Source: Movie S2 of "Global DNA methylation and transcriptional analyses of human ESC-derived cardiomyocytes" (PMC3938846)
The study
The authors differentiate the human embryonic stem cell line H9 into cardiomyocytes in culture, using the GSK3 inhibitor CHIR99021 followed by the Wnt inhibitor IWP4, and compare gene expression and DNA methylation in these cells with undifferentiated stem cells and stem-cell-derived neural stem cells.

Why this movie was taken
It is part of the basic description of the cultures. On day 15 of differentiation, sheets or clusters of cells were collected by washing or manual picking and re-plated on fresh Matrigel-coated dishes in RPMI/B27 medium; the caption says these subcultured cells were filmed on day 25. Live cells, inverted Olympus IX51 microscope, 10x objective, greyscale transmitted light; no fluorescent marker is mentioned. One panel, no drug treatment during filming stated. The field of view differs between the first and last frames. Many frames are repeats (about 298 distinct of 1113). Frame interval, total duration and scale bar are not given. The match to Movie S2 rests on file order and caption; no label is printed.

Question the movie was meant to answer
What do the re-plated cells look like and do they show any movement, and if so where in the field, with what timing, and is it shared between regions?

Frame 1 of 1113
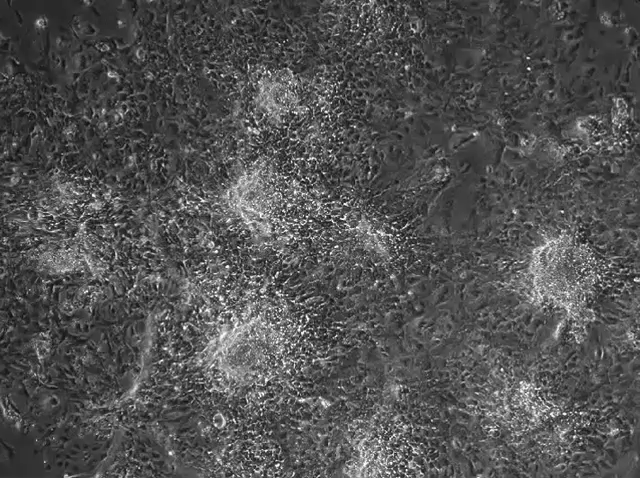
The replated culture has organised into dense, multilayered mounds joined by a thinner sheet of cells, roughly what is expected when clumps rather than single cells attach to Matrigel and spread. The mounds scatter light strongly because cells pile up there, whereas the sheet between them is flat enough to show individual outlines, with a few sparse areas of very spread cells. A cord-like strand runs beside one large mound in the close-up, probably a bundle of aligned cells and matrix.

Wnt activation by CHIR99021 pushes stem cells toward mesoderm, and IWP4 then blocks Wnt so that cardiac fate can follow. In stem-cell-derived cardiomyocytes generally, spontaneous action potentials open L-type calcium channels, calcium release from the sarcoplasmic reticulum adds to the signal, and sarcomeres shorten. Gap junctions pass the depolarisation between neighbours, so connected regions can beat together, while non-muscle cells may be pulled passively or interrupt conduction.

Without a marker, shape alone cannot say which cells here are cardiomyocytes, and the flat ones may include fibroblast-like cells. One still frame cannot show contraction either. The coming frames test whether mounds and sheet shorten rhythmically, and whether the continuous cell layer lets separate mounds share one rhythm.

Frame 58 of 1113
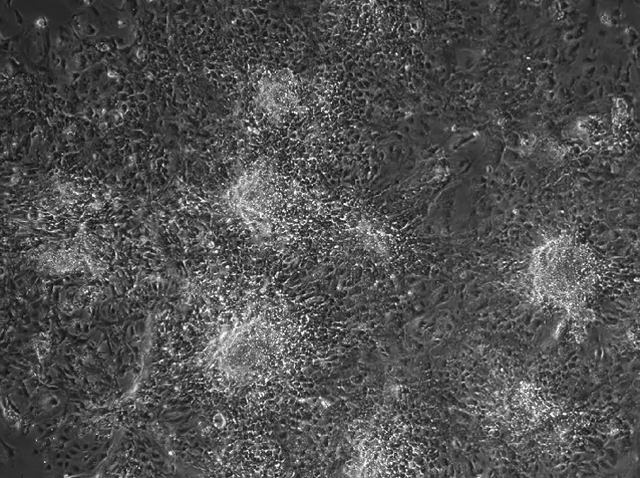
The mounds contract and relax once in this interval, so the replated tissue contains working cardiomyocytes. Starting within the first handful of frames, cells in several mounds are drawn inward, stay shortened until about frame 25, and are back in place by about frame 37. The large mound in the close-up, the mound next to it and the separate rounded mound all begin within a frame or two of each other. The shift is small, about 1% of a mound's width, so it is easily missed in widely spaced stills.

The sheet between mounds moves less, and the flat cells on the far side of the cord-like strand hardly move at all. That fits contractile cells concentrated in and around the mounds, pulling neighbours that are probably passive. The inward pull and full return are what sarcomere shortening followed by calcium removal and elastic recoil would produce, though calcium is not visible here.

After the beat the tissue rests through frame 58 with no migration or rearrangement. One beat gives no rate yet, but the near-simultaneous start already suggests that mounds share a trigger.

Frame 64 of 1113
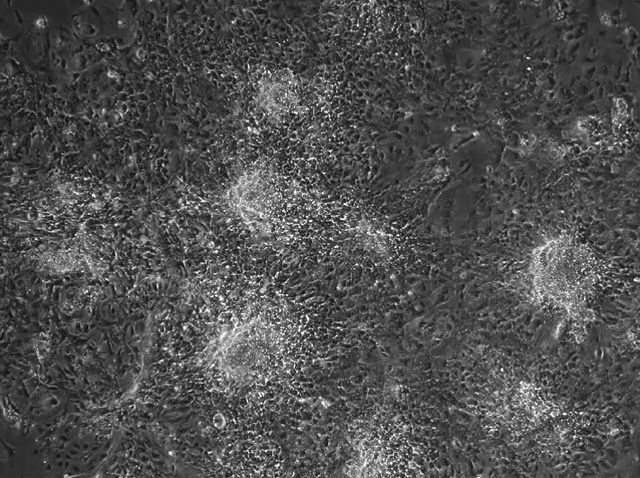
The culture is resting between beats over this short interval. The rounded mound, the granular patch below it and the flat sheet between them hold the positions they returned to after the first beat, and the cells fanning out from the mound's edge are neither drawn inward nor released. Slight texture differences in the sheet are no larger than flicker.

This stillness is a real diastole-like pause, since a beat of the size already seen would stand out clearly against it. In stem-cell-derived cardiomyocytes generally, a slow depolarisation during such a pause brings the pacemaking cells back to threshold, while calcium stays low and the sarcomeres stay relaxed. Neither voltage nor calcium is reported in this unlabelled movie. The pause already outlasts the contraction itself, and a second beat is needed before it can be turned into a rhythm.

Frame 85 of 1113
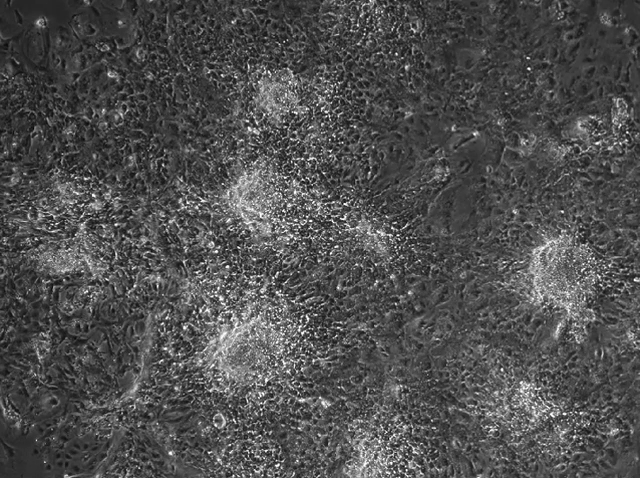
The culture stays at rest through almost all of this interval. The rounded mound, the granular patches facing it and the whorl of flat cells between them keep their spacing, and the cells radiating from the mound's edge are neither drawn inward nor released. The slightly smoother look of the flat cells is at the level of compression flicker, so it is not relaxation or a shape change.

The quiet period since the first beat has now lasted about 50 frames, longer than the roughly 30-frame contraction. A long pause between short contractions suits a slow spontaneous pacemaker rhythm, which is common in stem-cell-derived cardiomyocytes generally. All mounds are quiet together, with no extra beat in any one of them. That is what a shared rhythm would give, though separate pacemakers of similar slow rate could also be resting at once. The frame interval is unknown, so the pause cannot be given in seconds.

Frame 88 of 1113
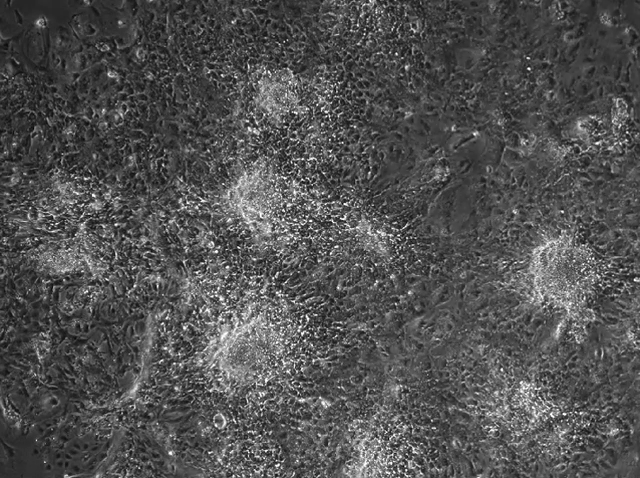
A second beat begins in these few frames. Cells in the mound beside the strand, the mound next to it and the separate rounded mound start to be drawn inward together, about 81 frames after the first beat began. The displacement is still small, a fraction of a cell width, and it has a consistent inward direction, unlike flicker.

Mounds that lie well apart start within about one distinct image of each other. In cardiomyocyte sheets generally, an action potential spreads through gap junctions far faster than the tissue shortens, so near-simultaneous onset is expected if the mounds are electrically joined through the sheet. A common start on two successive beats makes independent pacemakers unlikely, though this movie does not report voltage. The flat whorl between the mounds has barely moved yet, which fits cells that are tugged after the mounds shorten rather than leading the contraction.

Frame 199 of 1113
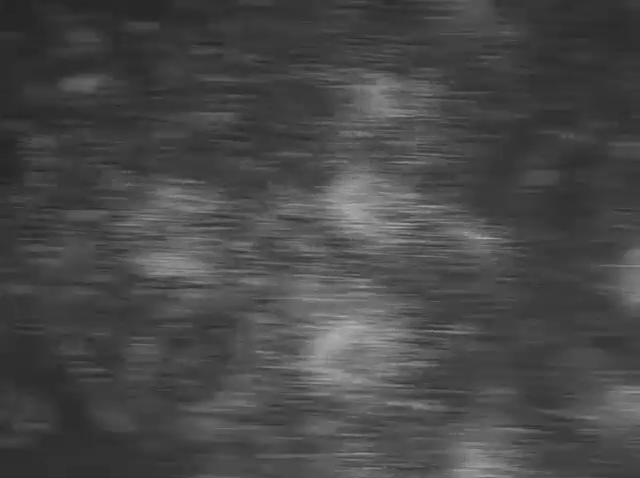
The first region completes its second beat and starts a third before the dish is moved. The mounds stay drawn inward until about frame 107 and recover by about frame 120. They rest for some 45 frames, then shorten again from about frame 168. Onsets near 5, 86 and 168 give a steady cycle of 81-82 frames, with contraction and recovery taking a little over a third of it.

Every resolvable mound joins each beat, so this region has one shared rhythm. The mounds converge on their own centres, and the rounded one loses roughly 2% of its projected area. The whorl of flat cells follows six to eight frames later with a smaller shift, as expected if it is mainly pulled. Flat cells beyond the strand stay still, so the strand probably borders poorly contractile or firmly anchored tissue.

The large change from about frame 195 is the dish moving under the objective: all mounds shift together and blur in one direction. The third relaxation is hidden by that move.

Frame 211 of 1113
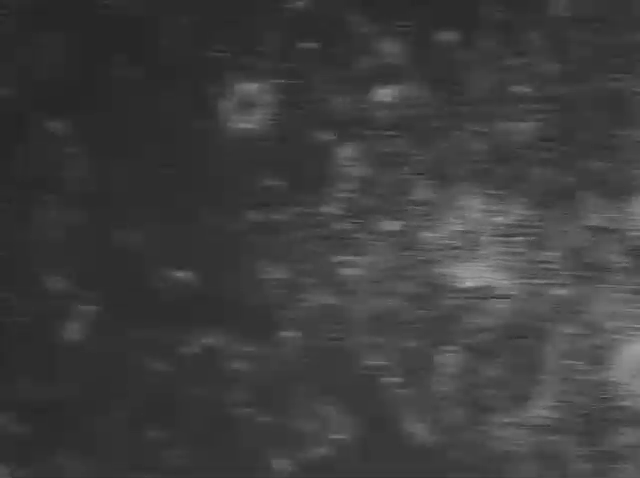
The culture itself shows no resolvable contraction here, because the dish is still travelling under the objective. The mounds, the patch beside them and a small ring-shaped cluster all shift together in one direction and keep their spacing, without the inward pull and recoil of a twitch.

The move brings in the edge of the dense region, where the thick mounds give way to a thinner, patchy zone of small, scattered clumps. Such unevenness is expected when pieces of tissue, rather than counted single cells, are replated: cells stay crowded where a piece lands and thin out beyond it. The ring could be a small aggregate with a thick rim or a hollow, cyst-like cluster, and some of the isolated bright spots may be rounded or dying cells; the blur prevents a choice.

If the gaps are truly cell-poor, they would probably limit gap-junction coupling between this zone and the mounds, so any beating clumps here could keep their own rhythm. That needs a steady view to test.

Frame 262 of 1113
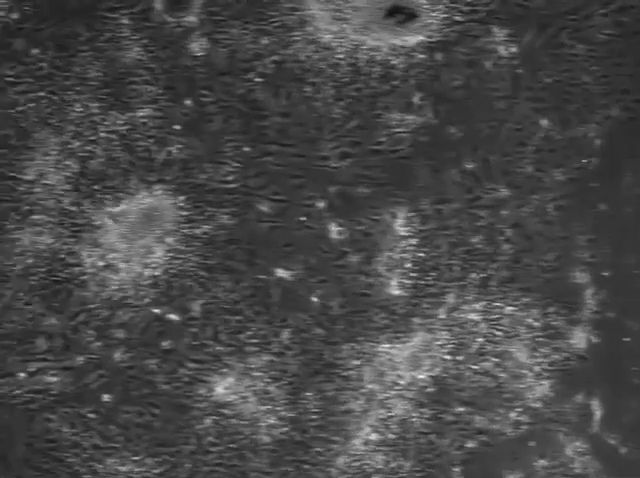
The culture shows a second dense territory, again with no resolvable contraction because the dish is still moving, though more slowly by the end. All structures drift together and keep their spacing, with no local pull or recoil. The sparse zone I described as the edge of the dense region is better read as a gap between two cell-rich areas. Its ring-shaped cluster briefly sharpens into a rim around a dark centre, which favours a hollow or cyst-like aggregate, though a bubble or debris is possible.

In the new territory, a rounded mound, a smaller neighbour and a broad curved ridge rise from a seemingly continuous sheet, probably where separate replated pieces landed and their outgrowths merged. A larger mound contains an irregular dark patch, which could be a cavity, very thick tissue or dead material.

If the sheet contains enough coupled cardiomyocytes, it could carry a beat between these mounds, while the sparse gap would probably isolate them from the first region. The slowing dish should soon allow that test.

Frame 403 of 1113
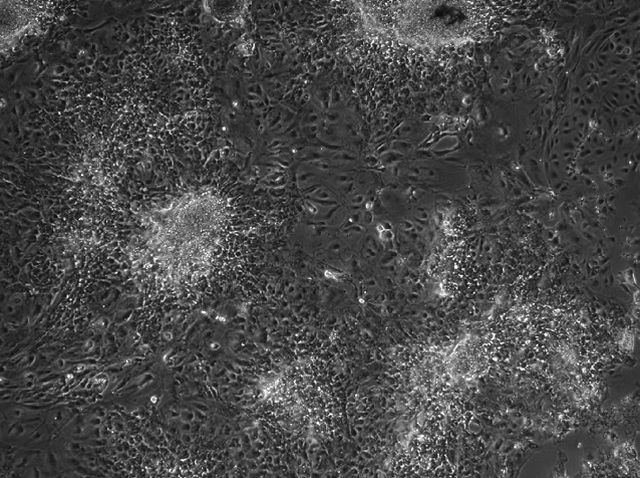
The second territory beats too. As the dish slows, its mounds are already drawn inward, and they relax to a resting shape by about frame 281. They rest for about 60 frames, then contract again from about 342 to 373. The rounded mound, the dark-patch mound, the granular ridge and the smaller clumps all join, starting within several frames of each other, with the rounded mound and ridge among the first.

The sharper detail refines my description of a continuous sheet: it is a patchwork. Small, crowded cells surround the mounds and grade into a zone of large, flat cells with visible nuclei, with streams of elongated cells at the margins. The crowded cells move with the beat. The flat zone and elongated streams move several times less, so they probably include few strongly contracting cells.

In rat cardiomyocyte strands, coupled fibroblast-like cells slow conduction [PMC7113375]. Here the mound and ridge still beat together across the flat zone, so if it slows the impulse, the delay is shorter than I can resolve, or the impulse goes round it. The rhythm seen in the first region is therefore not confined to it.

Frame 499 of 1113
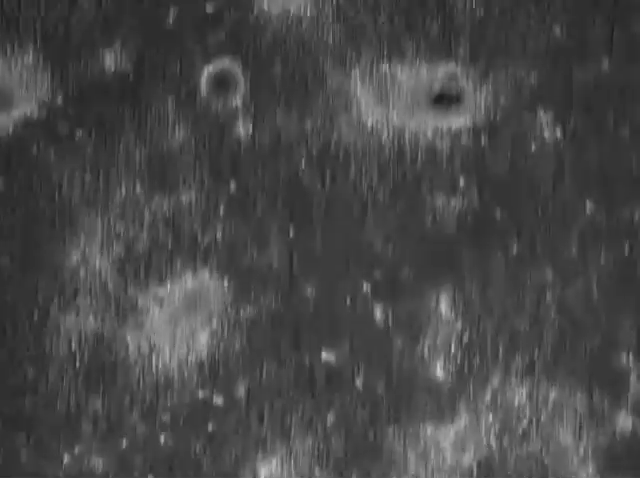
The second territory beats once more, from about frame 432 to 465, before its steady view ends. The rounded mound, the ridge, the dark-patch mound and the smaller clumps again shorten together, about 90 frames after the previous beat, so the cycle here is slightly longer than the 81-82 frames timed in the first region. The order of movement also repeats: the rounded mound and ridge are among the first, while the mound at the edge of the view follows a few frames later. That repeat suggests a preferred route of activation, although slower shortening of thick tissue could produce a similar lag.

The cells fanning out from the rounded mound are pulled inward and released, whereas the elongated streams hardly move.

The closing change from about frame 489 is the dish moving. The move brings a ring-shaped structure, different from the small ring in the sparse gap, and the mound with the dark patch fully into view. The patch travels with its mound, so it probably belongs to that tissue or is stuck to it; a cavity, very thick tissue or dead material remain possible.

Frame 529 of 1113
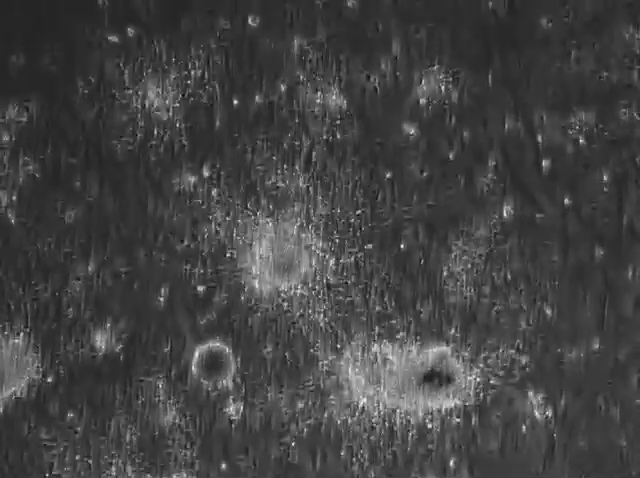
The culture's contractile state can't be judged here, because the dish is still travelling, unevenly and more slowly by the end. The ring, the mound with the dark patch and a newly revealed rounded mound shift together and keep their spacing, so no local pull or recoil stands out, though a small twitch would be hidden by the blur.

The new mound has a dense core that fades into a granular halo, which reaches toward the dark-patch mound. It probably marks another replated clump whose cells grew outward, and the halo could be a cellular bridge between the two. Fainter, smaller patches farther out may be thinner colonies.

The ring keeps its shape and the small cluster at its side throughout, so it is probably stuck down rather than floating loose. The dark patch now shows a brighter arched rim, which slightly favours a cavity or cyst-like fold over dead material, without excluding it. Cyst-like structures would suggest some non-cardiac cells, but only a marker could show that.

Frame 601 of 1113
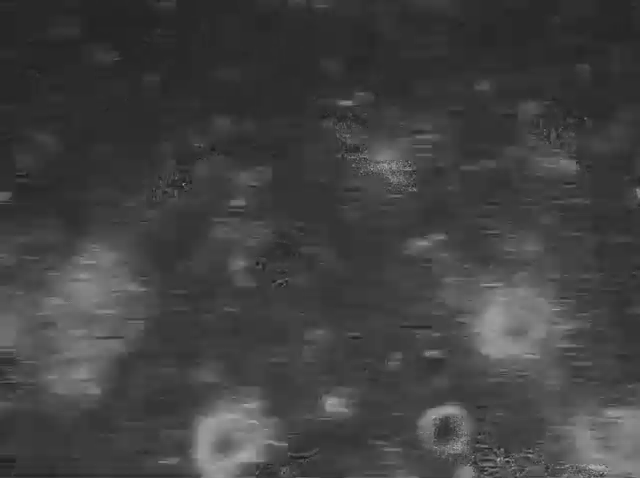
The culture shows no beat here, but the dish settles only briefly, from about frame 559 to 569, before it is moved again. During that short stop the new mound, the ring and the dark-patch mound hold their places. At the cycle of about 90 frames timed before, a beat should have been due while the dish was moving before this stop, so a pause now is expected. The later sideways shift carries all the structures together.

The brief sharp view supports the bridge I suggested: small, crowded cells spread outward from the new mound and run continuously to the dark-patch mound, while larger, flatter and elongated cells lie farther out. This fits outgrowths from two replated clumps meeting. The dark-patch mound already beat in time with its neighbours, so the bridge is a plausible path for carrying the rhythm to the new mound, though contact alone does not show coupling.

The move then reveals a large elongated mound and another with a bright rim around a dimmer centre. That centre could be a cavity or simply thicker tissue passing less light; the blur prevents a choice.

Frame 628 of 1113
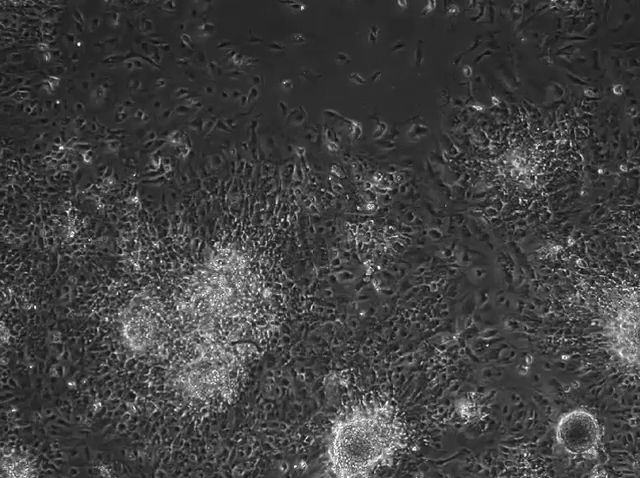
The third territory comes into focus as the dish slows, and no beat starts or ends in its last sharp views. The lobed mound, the rimmed mound and the ring drift together, so this is stage movement. At the cycle timed earlier, a contraction was due shortly before these frames. The mounds could therefore be held in shortening rather than resting, which a view with no change cannot decide.

The focus corrects my earlier description: the elongated mound is a broad, lobed mass with a small rounded mound at its side, probably several replated pieces whose outgrowths merged. A dark curved line travels with the mass and may be a tissue crease or a stuck fibre. Granular cell texture fills the rimmed mound's centre, favouring thick or domed tissue over an open cavity. The ring's bright rim and darker centre still allow a cyst.

Beyond the lobed mass, crowded cells give way to elongated cells aligned toward a nearly bare area with scattered spindle-shaped cells, probably an outgrowth front. Crowded cells connect the mass to the rimmed mound, a possible conduction path between them.

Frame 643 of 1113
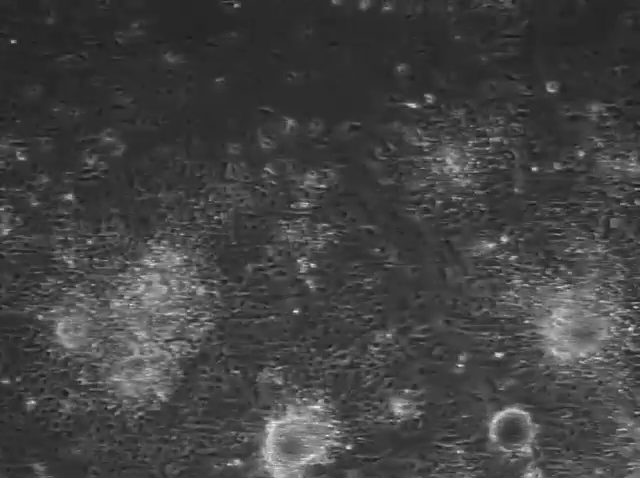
The lobed mass and its neighbours hold one posture in the short still view before the dish moves again. The crease or fibre, the small rounded mound at the mass's side and the rimmed mound keep their places, with no new pull or recoil. The view lasts only a few frames, far less than the roughly 30-frame contraction seen in the other regions, and it falls where a contraction is due. The stillness therefore does not mean that this tissue is silent; the mounds may be holding a contraction.

All the tissue then shifts together by about the same distance, from the outgrowth front to the ring, as stage movement would produce. The small cluster stays at the ring's side despite this jolt, again suggesting firm attachment.

The move brings a rounded mound beyond the ring fully into view. Its dense centre fades into a granular halo, and it sits in the same place relative to the ring as the core-and-halo mound seen earlier, so it is very probably the same clump. Its middle now looks dimmer than its rim, which could mean thick tissue or a cavity; the blur prevents a choice.

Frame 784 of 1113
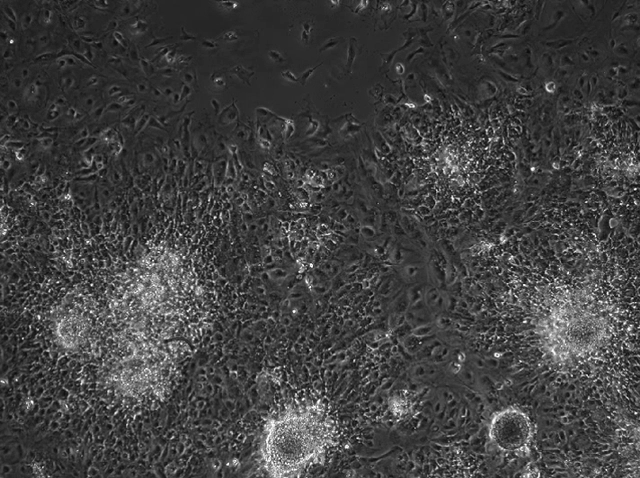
The third territory comes to rest and beats with the same slow rhythm. The mounds were more drawn in before the last stage move than they are once the dish stops, so that move overlapped the end of a contraction. After a rest, they shorten from about frame 696 and recover by about 733. The next beat starts near 778, about 83 frames later.

The core-and-halo mound beyond the ring moves first. The rimmed mound and the small mound beside the lobed mass follow within a few frames, and the distant granular patch about eight frames later. The lobed mass begins early but reaches half its shift much later than its side mound. The rimmed mound draws inward by about 2% of its area. The near-bare area stays still and the band of elongated cells moves little, so it is not the main source of pull, yet the mounds on both sides share the rhythm.

The ring moves early in the beat while the sheet outside it barely moves. Its side next to the attached cluster shifts most, so contractile cells probably lie in its wall or in that cluster. Fine cell texture fills its darker interior and the centre of the core-and-halo mound, favouring thick tissue, although a hollow beating body remains possible for the ring.

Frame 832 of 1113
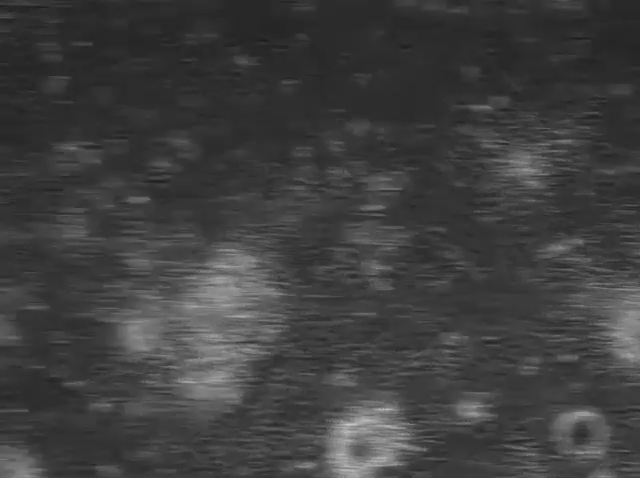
The third territory completes the beat that began just before this interval, then rests until the dish starts to move. The core-and-halo mound reaches its greatest shortening near frame 793 and the rimmed mound near 797, while the lobed mass peaks later, near 805. All are back in place by about frame 817. The ring recovers most of its shift by about frame 795, earlier than its neighbours, as it did in the previous beat.

Crowded cells between the lobed and rimmed mounds are drawn along and released, so the sheet is mechanically continuous with the beating mounds. The later peak in the lobed mass could reflect delayed activation or slower shortening of a larger, merged clump; only a voltage or calcium signal would separate these.

The closing change from about frame 825 is stage movement: every structure shifts in the same direction by nearly the same distance. The rimmed mound looks hollow in this blur although cell texture filled its centre at rest, so dim centres seen only during movement are poor evidence for cavities. Another dense mound is just entering beside the lobed mass.

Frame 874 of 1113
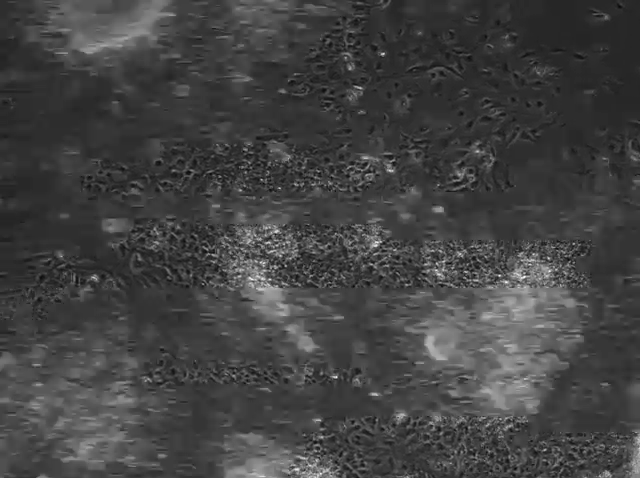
The culture shows no resolvable contraction here, because the dish is still travelling, fast at first and then more slowly. Even in the sharp views the lobed mass, its small side mound and the rimmed mound drift together without local pull or recoil. The final patchwork of crisp and smeared strips is an encoding fault, not a change in the cells.

The move shows how far the dense tissue extends. A narrow oblique ridge, two granular mounds and a large mound with a sharp, wavy edge lie beyond the lobed mass, probably more replated pieces. The dense mound I saw entering is one of the granular ones. The wavy edge suggests a steep-sided or folded aggregate, unlike the granular mounds that grade into the sheet.

Small, crowded cells run unbroken from ridge to lobed mass, another possible conduction path if they include coupled cardiomyocytes. Streams of elongated cells border the granular mounds and might weaken coupling if they are non-muscle. A steady view is needed to test either.

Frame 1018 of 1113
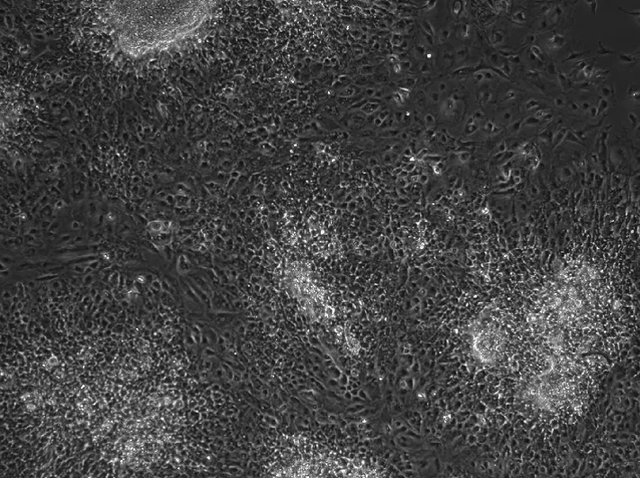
The fourth territory beats as well. The dish stops first near frame 881, with the mounds drawn inward, and the tissue relaxes as a second short stage move ends near 905. After a rest, a full beat runs from about 968 to 1005. The lobed mass, its small side mound, the oblique ridge, the granular mounds and the wavy-edged dome all take part. The side mound starts first, the dome a few frames later, and the ridge and nearest granular mound about eight frames after it. The lobed mass is slow to reach its full shift, as in the previous territory.

The onset is 190 frames after the last directly timed one, which fits two cycles of about 95 frames and a beat hidden by the stage move. Crowded cells between ridge and mass are tugged and released, whereas the near-bare area stays still.

Sharp focus shows the wavy-edged mound as a steep, finely textured dome with a fringe of small cells, so it too is probably a replated clump with outgrowth. A band of flat, elongated cells separates the ridge from the granular mounds and moves little, yet tissue on both sides keeps the same rhythm.

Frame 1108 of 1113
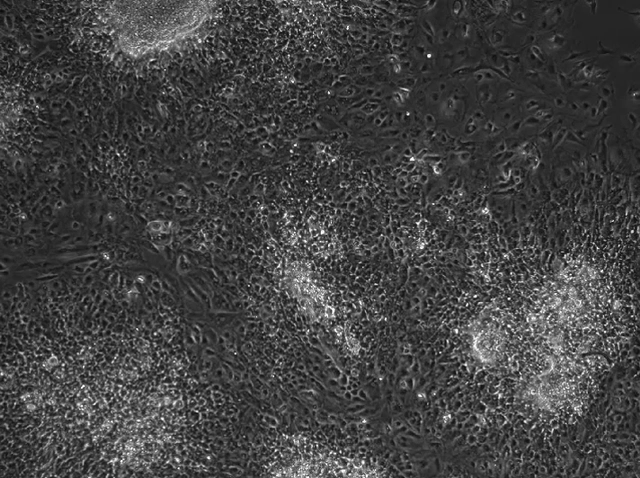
The fourth territory rests, then beats once more from about frame 1064 to 1100, and ends the movie relaxed. The onset comes 96 frames after the previous one, longer than the 81-82 frames at the start, so the rhythm has slowed modestly if one pacemaker drives all these regions. The wavy-edged dome moves most, and the lobed mass, its side mound, the ridge and the granular mounds all join within the same beat.

The order repeats: the side mound leads by a few frames, the dome, ridge and granular mounds follow, and the lobed mass reaches half its shift about 20 frames after its side mound. A lag that recurs so closely is a property of the tissue, probably activation arriving in sequence or slower shortening of a large clump, rather than chance.

The near-bare area stays still and the flat, elongated band moves little. Across the four territories, the contracting tissue is the mounds and their crowded outgrowths, and within each view it follows one rhythm. Cell identity still needs a cardiac marker, and conduction a voltage or calcium indicator.

